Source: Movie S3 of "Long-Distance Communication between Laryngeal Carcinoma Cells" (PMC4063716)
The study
The authors grow primary cells from a patient's laryngeal tumour and study the thin membranous tubes that link distant cells in culture, sorting them by how they form and examining their electrical properties, dye permeability and contents.

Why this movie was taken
It belongs to the part on what the tubes contain and carry. It is a close view of part of one tube of the type called TT2, made when a rear lamellipodium of one cell extends and attaches to a remote cell. The cells are live and untreated apart from MitoTracker Green, which labels mitochondria (green). Single panel, fluorescence only; the tube runs left to right and no cell bodies are identified in the view. 120 frames. Scale bar 10 µm. A clock at lower left reads 00:00.040 in the first frame and 59:80.040 in the last; its units are not explained and the frame interval is not stated, so real timing is uncertain.

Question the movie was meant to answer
What do labelled mitochondria inside the tube do over time, if anything?

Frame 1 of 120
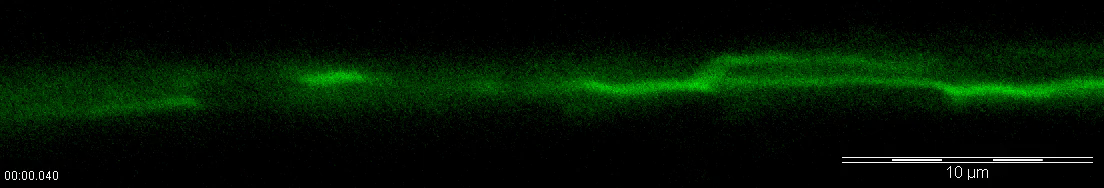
A TT2 tube between two laryngeal carcinoma cells holds mitochondria along its shaft. This tube began as a rear lamellipodium that attached to a remote cell, so it is a drawn-out piece of cell body, wide enough to hold organelles. The faint MitoTracker Green haze, probably dye in the cytoplasm plus out-of-focus mitochondria, suggests a lumen roughly 2–3 µm across.

In other cells, kinesin and dynein move mitochondria along microtubules through Miro/TRAK adaptors, while actin and myosin support shorter movements and anchoring [PMC8077471]. Nanotubes thicker than about 0.7 µm often contain both filament systems [PMC11011538], but neither is labelled here. MitoTracker Green accumulates in mitochondria with limited dependence on membrane potential, so its brightness reports mainly where mitochondria lie, not how active they are.

The mitochondria are unevenly spread. One short mitochondrion, about 3 µm long, sits apart from its neighbours. On one side of it lies a fainter thread about 4 µm long; on the other, long threads run almost continuously with the tube axis. There, two strands lie side by side for several micrometres, either as a branched mitochondrion or as overlapping separate ones. Alignment with the axis fits organelles lying along cytoskeletal tracks, or simply confined by a narrow tube.

A single frame cannot show transport. The movie will test whether these mitochondria travel, in which direction, and whether they fuse, divide or stay put; without cell bodies in view, delivery into another cell cannot be judged.

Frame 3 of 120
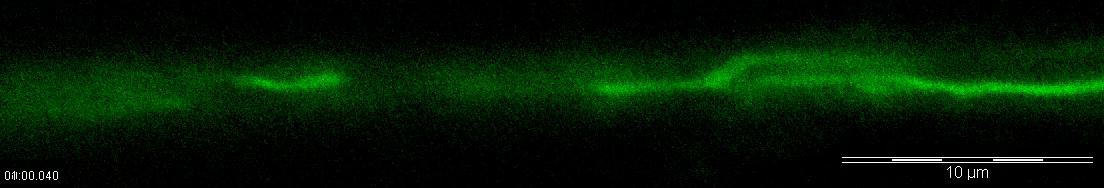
The isolated mitochondrion is travelling along the tube while the long threads beyond it largely hold their place, so organelles in this TT2 tube move independently. It first lengthens at both ends, then its leading end advances about 2 µm away from the threads and its rear follows more slowly. It now spans roughly 4.5 µm instead of 3 and is slightly bent. Probably a motor pulls the front along a cytoskeletal track while the rear drags or stays tethered, though part of the extra length could be mitochondrion coming into focus. Because the threads' fork stays nearly still, drift of the whole tube cannot explain the movement.

The clock seems to advance 30 units per frame and roll over at 60, suggesting about 30 s per frame. The average would then be below 0.1 µm/s, slower than typical microtubule motor runs elsewhere, but pauses or reversals between frames would be hidden.

The paired strands blur and shift slightly, which does not show fusion or division.

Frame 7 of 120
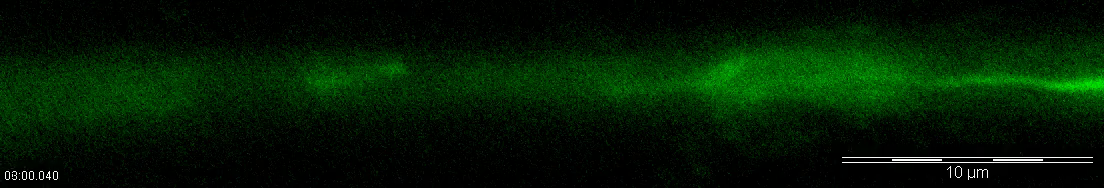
The isolated mitochondrion reverses and now travels toward the long threads, so transport in this TT2 tube can run both ways. Both ends first shift about 1 µm as the body kinks into a shallow V, with a faint second limb at its rear. The rear then gains nearly another 1 µm while the front stalls, shortening the body from about 4.5 to 3.8 µm, and only then does the front move ahead again. Over the four steps both ends advance about 2.5 µm, with the smallest step last. If the clock reads minutes and seconds, that averages roughly 0.02 µm/s.

Such a reversal fits opposing motors on one mitochondrion, or a switch between tracks. The kink and the stalled front suggest that the rear was driven forward while the front met resistance, though tilting out of focus could also shorten it. Slow cytoplasmic flow remains possible, but the threads' fork barely moves, which argues against bulk drift of the tube.

The paired strands blur into a haze and the near end of the threads fades, probably because they are leaving focus, so this does not show fusion or loss of mitochondria.

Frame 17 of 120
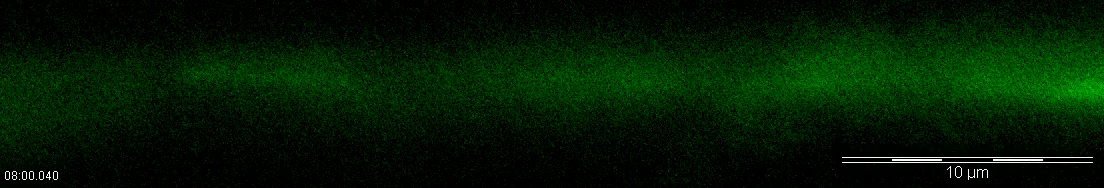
A second short mitochondrion now moves along the tube, so transport in this TT2 is not limited to one organelle. The threads' near end brightens over about 2 µm, and one step later a mitochondrion nearly 4 µm long lies between the threads and the isolated one; it was probably released there, though it may have entered focus. It then advances about 1.9 µm away from the threads in one frame (about 0.06 µm/s if frames are 30 s apart) and stalls. The isolated mitochondrion reverses again, retreats about 2 µm from the threads, then edges back, so the two approach each other, which bulk flow in one direction would not produce. Independent motor attachment is more likely.

Next, the newcomer is no longer distinct, and a faint mitochondrial thread about 6.5 µm long lies where the isolated one was, roughly the two lengths combined. The added length, however, lies at the end facing away from the newcomer, so simple end-to-end fusion of the two is unlikely. Stretching, or overlap with the fainter mitochondrion seen on that side at the start, fits better, although focus is poor. This thread then shifts by no more than about 2 µm.

The long threads and their fork dissolve into haze, probably because the tube shifts out of focus; this does not show mitochondrial loss or fragmentation.

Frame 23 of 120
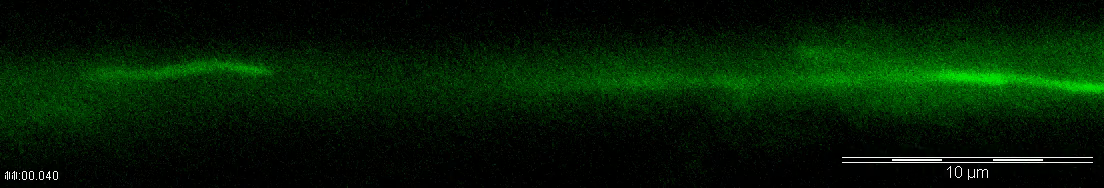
The mitochondrial thread breaks its pause and travels away from the long threads as one unit, netting about 3.5–4 µm in six steps (roughly 0.02 µm/s at 30 s per frame). Progress is stop-and-go: one step of about 2.4 µm, a pause, a slip back of about 0.5 µm as the body arches, then about 1.6 µm forward and a slower finish. Both ends move together and length stays near 7 µm, so this is probably one long mitochondrion, or two firmly joined; this does not show how it gained its length.

As the body slides forward, its bend stays at nearly the same place in the tube and so shifts toward its rear. It may be following a curved track or rounding an obstacle; the arch during backslip suggests competing forces or slack.

The long threads sharpen again and a faint side strand returns, supporting the earlier reading that they had left focus, though some incoming mitochondrial material cannot be excluded.

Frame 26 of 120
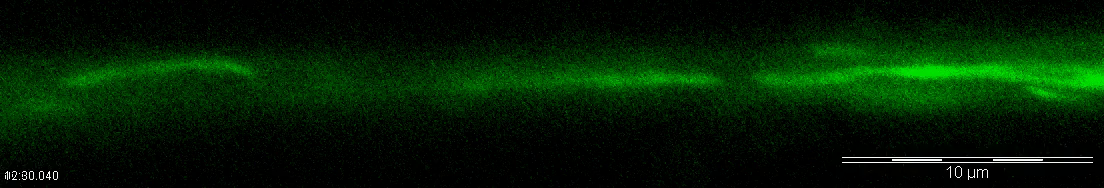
The long mitochondrial threads reorganise: by the end of the interval, a gap of about 1.3 µm separates their leading portion from the rest. One step earlier, the signal ran continuously through this spot. This could be Drp1-driven fission, as in other cells, or two mitochondria lying end to end and pulling apart. The leading portion also reaches some 3 µm further toward the isolated mitochondrion, but its faint tip may be coming into focus, so travel is not certain. If the gap persists and widens, true separation becomes more likely.

Farther along, a second strand appears beside the main thread, then merges with it in the image, and a short oblique mitochondrion shows up below. The tube there probably holds several overlapping mitochondria, either arriving or entering focus.

The isolated mitochondrion creeps only about 0.8 µm further away, keeping its length near 7.4 µm and smoothing into a shallow arc. The short side strand barely moves, so bulk drift remains unlikely.

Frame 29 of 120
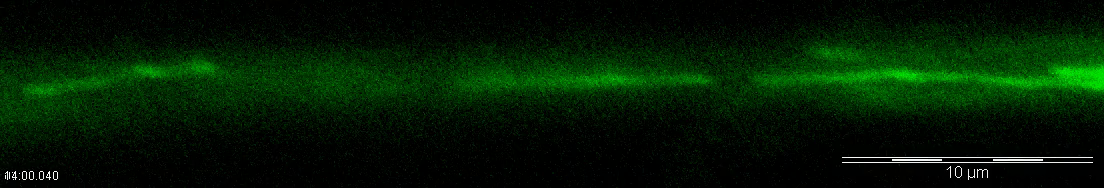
Two mitochondria now travel in opposite directions at once, the clearest sign yet of two-way transport in this TT2 tube. A bright mitochondrion overlapping the long threads withdraws from the isolated one: its near end retreats about 3 µm over the last two steps (0.05 µm/s at 30 s per frame), uncovering a single thin thread beneath. This supports the earlier reading of overlapping mitochondria there, though the thread could also be a thin tail of the same organelle.

The isolated mitochondrion moves about 1.6 µm the other way, mostly in the last step after a near-pause, keeping its length near 7.5 µm. Its rear then looks beaded, with two bright spots; this could reflect local constriction or parts tilting out of focus, and is not evidence of division.

The gap in the long threads persists but does not steadily widen (1.3–2 µm), so these are probably separate mitochondria, now parked. The stationary side strand again argues against bulk drift and favours motors acting independently on each mitochondrion.

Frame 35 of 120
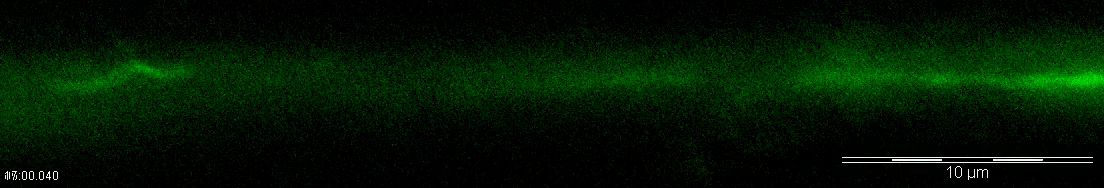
The isolated mitochondrion reverses again, and its two ends do not turn together. At first its rear follows the front away from the long threads, gaining about 2 µm over four steps and moving fastest in the last two. The front, however, turns back one step before the rear does, so the body shortens from about 7.5 to 5.5 µm. Both ends then move toward the threads (the rear by about 1.3 µm in one step, roughly 0.04 µm/s at 30 s per frame), and the body buckles into a kink. Opposing motors at separate points along one mitochondrion would compress it this way, as in the earlier reversal, although its faint front may also be leaving focus.

The gap in the long threads now widens, from about 1.6 to 4 µm, contrary to my earlier reading. A bright portion beyond it shifts about 1 µm away, supporting separate mitochondria, but the edges are blurring, so defocus probably exaggerates the gap. The bright mitochondrion at the far end stops withdrawing and shows no further clear net travel.

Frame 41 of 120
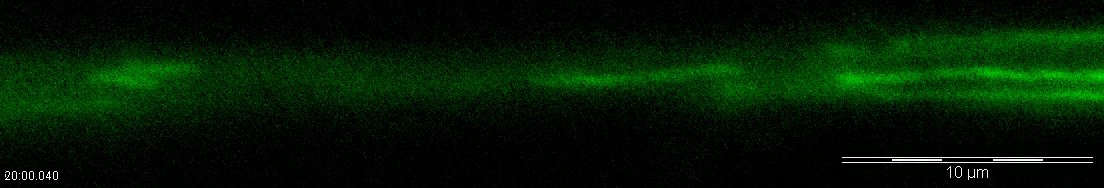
The far end of the tube fills with parallel mitochondria. A lower strand appears beside the main thread and its tip reaches toward the isolated mitochondrion by about 4 µm, then 2.6 µm in the next step (roughly 0.1 µm/s at 30 s per frame), while a fainter upper strand also lengthens. Progressive lengthening suggests motor-driven arrival, but sharpening elsewhere means entry into focus could contribute. Three strands about 2.3 µm apart overall show that this TT2 has room for several mitochondria side by side.

The isolated mitochondrion first straightens, then its end away from the threads moves about 2 µm toward them while the other end hardly moves. It shortens from about 5.8 to 4.2 µm and becomes two overlapping segments, probably a fold under compression, though two mitochondria sliding past each other would look similar.

The leading portion, back in focus, remains 3.5–4 µm from the rest. The gap's widening was therefore mostly real, not mainly defocus, which favours separate mitochondria.

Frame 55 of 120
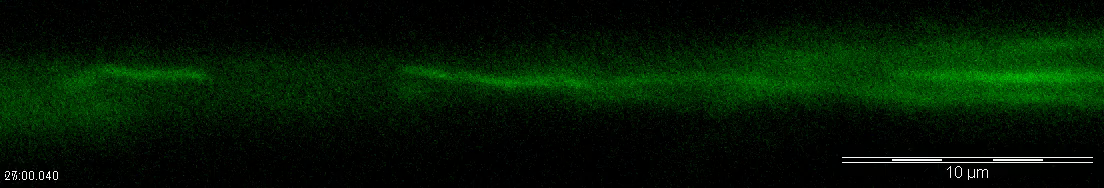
A mitochondrion in the leading portion of the long threads makes the longest run so far, travelling toward the isolated one. A bright stretch first stands out over a fainter thread as that thread's near end fades. Its front then advances about 9.5 µm in five steps, with about 5.5 µm of that in the two fastest (roughly 0.09 µm/s at 30 s per frame), bending at its tip before it slips back a little and stalls. Its rear does not keep pace. After one jump forward it stops, so the bright stretch lengthens from about 4 to 8 µm over the next two steps. The mitochondrion may stretch behind a pulled tip while its rear is held, or slide out from over a parked partner, whose fainter strand remains behind it. A nearby short mitochondrion hardly moves, again arguing against bulk flow.

The isolated mitochondrion opens from two overlapping segments into one arched thread of nearly 6 µm, its length before compression, which supports a fold. It then backs away about 1 µm and stalls.

An oblique strand enters the earlier gap, but defocus hides whether it joins the others, so fusion cannot be inferred.

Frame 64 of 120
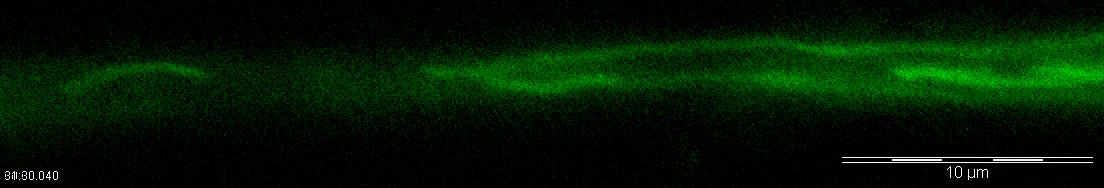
A new mitochondrial strand makes the longest and fastest run so far, travelling along one side of the TT2 toward the isolated mitochondrion. After it appears, its bright end stays put for two steps. A thin strand then shoots out beyond it, the tip advancing about 4.8 µm in each of two steps (roughly 0.16 µm/s at 30 s per frame) and some 12 µm in three. Such steady progress along one edge is hard to explain by focus alone and suggests motor transport on a track. As the tip leaves, the bright patch dims but stays in place, so a folded or bunched mitochondrion is probably being drawn out, or a long one is sliding in with its rear out of sight.

Meanwhile the mitochondrion that ran earlier backs up about 2.5 µm, so the two approach and pass side by side. They finally converge; a faint tip then projects 1.5 µm further, either the newcomer overtaking or the other turning back. Fusion is unproven. Before that, a faint body about 1 µm long beside the earlier runner's tip moves roughly 3 µm on toward the isolated mitochondrion over four steps, then fades; it is probably a small mitochondrion travelling alone.

A bright mitochondrion farther along, parked until then, also advances about 5 µm late in the interval, though sharper focus contributes. The isolated one merely jitters and arches, so the tube is not drifting as a whole.

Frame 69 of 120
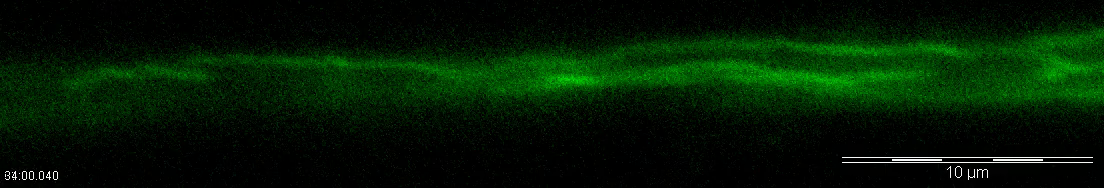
A long, thin mitochondrial strand crosses the gap to the isolated mitochondrion, advancing about 9 µm in five steps. It peaks at 2.5–2.8 µm per step (about 0.09 µm/s at 30 s per frame), then slows to roughly 0.5 µm as its tip reaches the other's near end. The bright segment where the two mitochondria had converged stays parked, so the strand probably slid past it. The tip ends slightly to one side of the isolated mitochondrion, which suggests passing or docking rather than fusion; the slowing could reflect obstruction or a track ending.

The isolated mitochondrion jumps about 1.5 µm toward the strand and returns in the next step, keeping its length near 5.5 µm, so it is probably loosely tethered.

Farther along, the bright mitochondrion's front runs another 5–7 µm the same way before merging with other strands. Its rear then draws away, opening a gap of about 1.7 to 4.7 µm behind it. That makes true travel more likely than sharper focus, although some of the gap may be defocus.

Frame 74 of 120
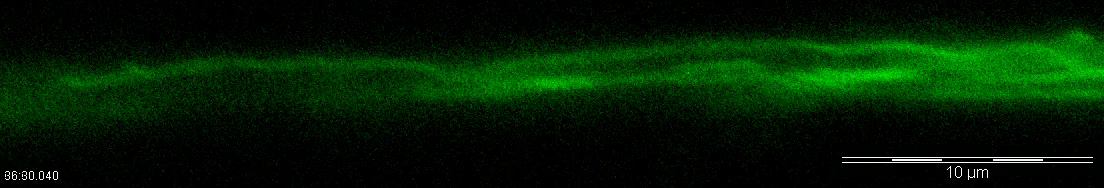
The strand that had reached the isolated mitochondrion pulls back and returns, so its earlier arrival was neither fusion nor firm docking. Its tip first withdraws about 2.3 µm in one step, opening a gap of about 1.7 µm while the isolated mitochondrion holds its place. It then re-advances about 5 µm in four steps (roughly 0.04 µm/s at 30 s per frame), at first slowly, then faster as it meets the other. Their overlap becomes a bright patch, and finally the tip projects as a small spur to one side, almost 3 µm past where the isolated mitochondrion's near end had been. Two membranes sliding past each other would look like this; the now continuous line does not prove fusion. The withdrawal and return probably reflect opposing motors or an elastic tether.

At the far end, signal refills the gap behind the bright mitochondrion in the last two steps, as strands there reach toward it. More mitochondria are probably arriving, but the diffuse edges mean out-of-focus organelles contribute. The bright segment in the middle stays parked, so the tube itself is not drifting.

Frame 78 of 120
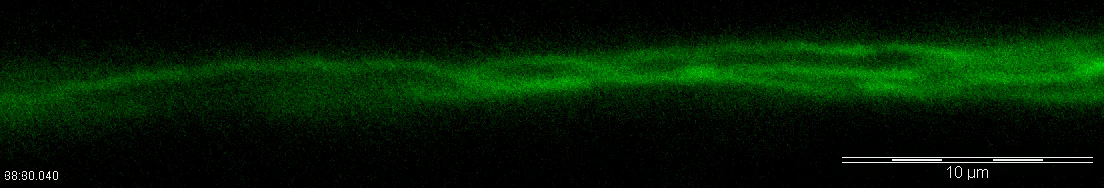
The mitochondrial strand and the isolated mitochondrion now form one smooth, continuous line, and the end farthest from the other threads creeps outward. The small spur at their overlap vanishes in the first step. After that pause, the far end extends about 2 µm or slightly more over three steps (roughly 0.02–0.03 µm/s at 30 s per frame), fading into haze. The strand may have aligned with or fused to its neighbour, or slid further along it. The overlap is too blurred to decide, and focus could add to the apparent extension.

In the middle, the bright segment stays parked while a second strand arches beside it, leaving a narrow dark space between them; this supports separate mitochondria sharing the lumen. Farther along, a bright patch shifts about 1.5 µm toward the isolated mitochondrion in one step, then stalls, while the strand's rear merely jitters. This may be a local thickening or overlap sliding along a parked thread. A short, bright stretch on the lower strand appears only in the last step, so arrival and refocusing are equally possible.

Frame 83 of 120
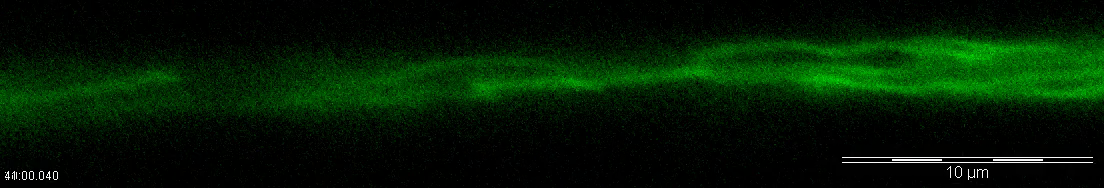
The long mitochondrial line now leaves the middle of the tube, travelling away from the other threads in one of the fastest runs so far. After a one-step pause its rear end becomes distinct and withdraws about 3.4, 4, 2.3 and 0.6 µm in successive steps (peak about 0.13 µm/s at 30 s per frame). This fits sustained motor pulling followed by braking, and the earlier outward creep may have been its start. The line moves as one and leaves no sharp strand along its own edge, so the strand and isolated mitochondrion were probably coupled or fused; its front is lost in haze at the limit of view, so folding there remains possible.

A fainter strand advances the same way along the opposite edge, its tip gaining about 4 µm in the two steps when the line runs (roughly 0.07 µm/s) before it blurs. A second track, or drag by the departing line, could carry it. Another strand behind the line arches into haze, leaving a gap of over 6 µm along that edge at mid-run. The bright middle segment stays parked, so the tube is not sliding. Farther along, a strand tip retreats about 3 µm the opposite way over the last two steps, while a lower bright stretch advances about 2 µm, then partly slips back, so traffic still runs both ways.

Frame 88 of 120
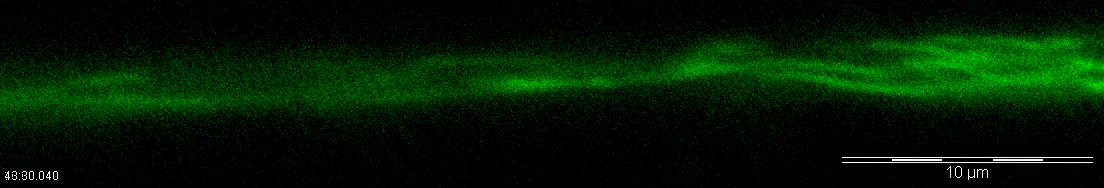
A long mitochondrial strand on one side of the TT2 separates into two parts, probably by fission or by two end-to-end mitochondria parting. It is thin but continuous until the second step, when a gap of about 2.5 µm opens. The far part withdraws another 1.5 µm away from the middle of the tube (roughly 0.05 µm/s at 30 s per frame), then nearly stalls with the gap near 4 µm; the short remaining part stays put. The two strands beside it sharpen into parallel lines, so general defocus cannot explain the break. The prior thinning would suit fission, but no constriction site or division protein is resolved.

The departed line brakes, creeping only about 1 µm further. The fainter strand that was advancing along the opposite edge sharpens and, within two steps, runs beneath the line's rear. It probably kept travelling on a separate track and caught up, although refocusing could contribute. The bright middle segment shifts by about 1 µm, against the line's direction, so the tube is not sliding.

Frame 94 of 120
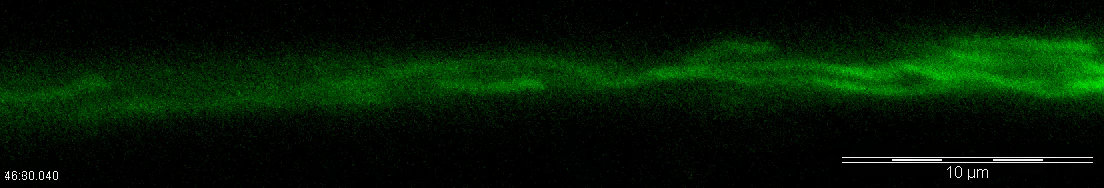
The separated upper strand keeps withdrawing toward the far bundle of mitochondria, so the break is a lasting separation rather than a passing thin stretch. Its near end pauses, retreats about 2 µm in two steps (roughly 0.03 µm/s at 30 s per frame), then stalls again. The short arched remnant stays put, so the gap grows from about 4 to 7 µm. Independent motors probably act on two separate mitochondria, but this does not settle whether fission made them.

The departed line holds still, then its rear moves nearly 2 µm further away in the last two steps. The strand beneath it first retracts its tip toward the middle by about 2.5 µm in one step, then reappears faintly farther out. It is therefore not firmly coupled to the line, although fading makes its path uncertain.

The middle segment breaks into beads for one step. It then re-forms and creeps about 1–1.5 µm the same way as the line, parting from the strand behind it, so "parked" is only approximate. The beading is too brief to show division. Between arch and bundle, two threads repeatedly break and rejoin in the image, and finally cross obliquely into the bundle. This suggests intertwined mitochondria changing overlap or focus, not proven fusion.

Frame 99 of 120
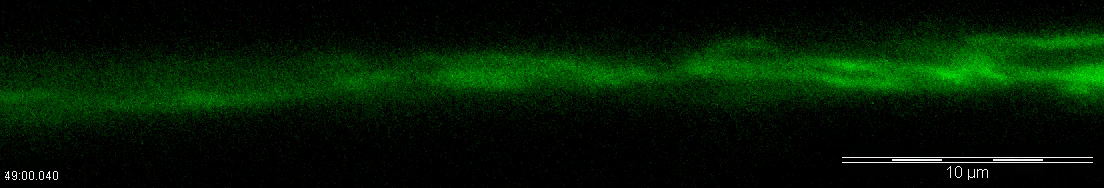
The mitochondria in the far bundle regroup sideways within the TT2, with little net travel along it. The middle and lower strands start as separate bright streaks, draw together over the last two steps and finish as one thick patch. The upper strand stays separate and a dark space of about 1 µm opens between them. Strands probably slid or rolled over one another in a lumen wide enough to allow it; this does not prove fusion.

Between arch and bundle, the oblique crossing gives way to a continuous lower thread, which then breaks up again as a bright patch forms at the bundle's entrance. Such rapid reversibility favours changing overlap or focus over repeated fission and fusion.

The middle segment's near end creeps another 1 µm the same way as the departed line, then blurs into its arching neighbour, probably through defocus. The line's rear also shifts about 1 µm further before fading. The arched remnant stays put, and the upper strand shows no sustained further withdrawal, so that separation has paused.

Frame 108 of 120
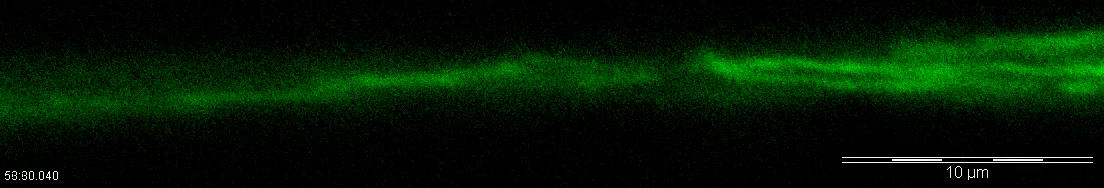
Paired mitochondrial threads between the arch and the far bundle part from the bundle and draw back toward the middle of the TT2. After their tips sharpen, the upper thread's far end withdraws about 4 µm in four steps (roughly 0.03 µm/s at 30 s per frame), its tip swelling into a bright bulb. The lower thread lags and still extends about 2.5 µm further, so the two probably slide independently. The bulb lasts only two frames before the tip thins again and edges back by about 0.5 µm, so it was probably a passing fold or compression of the end rather than a stable coil. Most of the bundle stays put, which fits separation better than tube drift.

As the thread retracts, the long-stable arch thickens, flattens and lines up with it, perhaps pushed from behind; neither fusion nor refocusing can be excluded. The far space then refills with diffuse signal, so reconnection is unproven, and a gap of nearly 2 µm opens on the arch's other side.

The middle segment now lies in a thin, nearly continuous line reaching toward where the departed line was last seen. It may have stretched or slid that way, but the fading of its arching neighbour suggests that focus contributes.

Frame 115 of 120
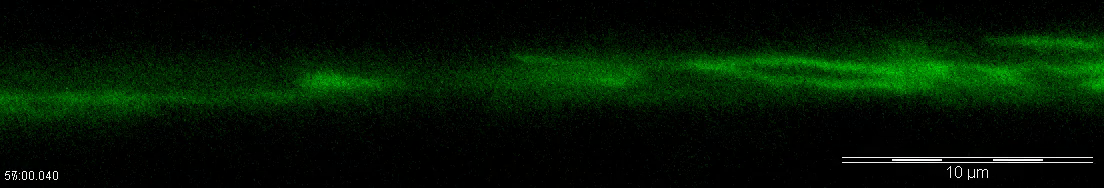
The middle mitochondrial segment shortens and detaches from its surroundings. Its end nearest the bundle withdraws about 5 µm in seven steps (roughly 0.025 µm/s at 30 s per frame), fairly steadily at first and slower near the end, while its other end creeps only about 1 µm the same way. The remaining body, about 3–4 µm long, is brighter and thicker, as expected if a thread folds or compacts, or slides over a partner; fading of the withdrawn stretch could exaggerate this.

The segment ends up offset from the thin line beside it, which still runs on beneath, so the near-continuous line I described earlier was probably two overlapping mitochondria rather than one stretched one. A space of nearly 5 µm now separates the segment from the hazy strands toward the bundle, which hold their place and argue against tube drift.

The paired threads stay apart along a narrow lens and show no net travel, which fits two mitochondria lying side by side, or one looped on itself. Both meet the bundle again, but fusion is unproven.

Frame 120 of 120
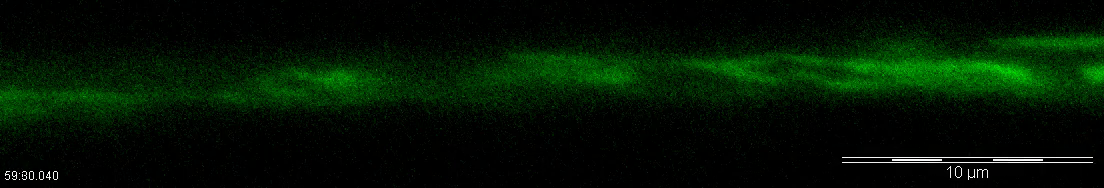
The far bundle now separates from a neighbouring mitochondrion. A thread runs between them for two steps, then breaks in the next, leaving a gap of about 2.5 µm that narrows to roughly 2 µm by the end. The strand along the tube's edge stays continuous beside it, so general defocus is unlikely. Two end-to-end or overlapping mitochondria probably slid apart, although fission is possible, and the partial closing argues against steady pulling.

The middle segment stays in place but its compact body loosens into two short, diverging strands, which favours a fold or overlapping mitochondria over one condensed organelle. The paired threads break and rejoin without net travel, and the arch stays put.

The clock advances in regular 30-unit steps and appears to end at 59:30, so about an hour has probably passed. Over that time, mitochondria in this TT2 ran, paused and reversed independently in both directions. This shows active traffic through the tube, probably motor-driven, but neither delivery into another cell nor fusion is demonstrated.

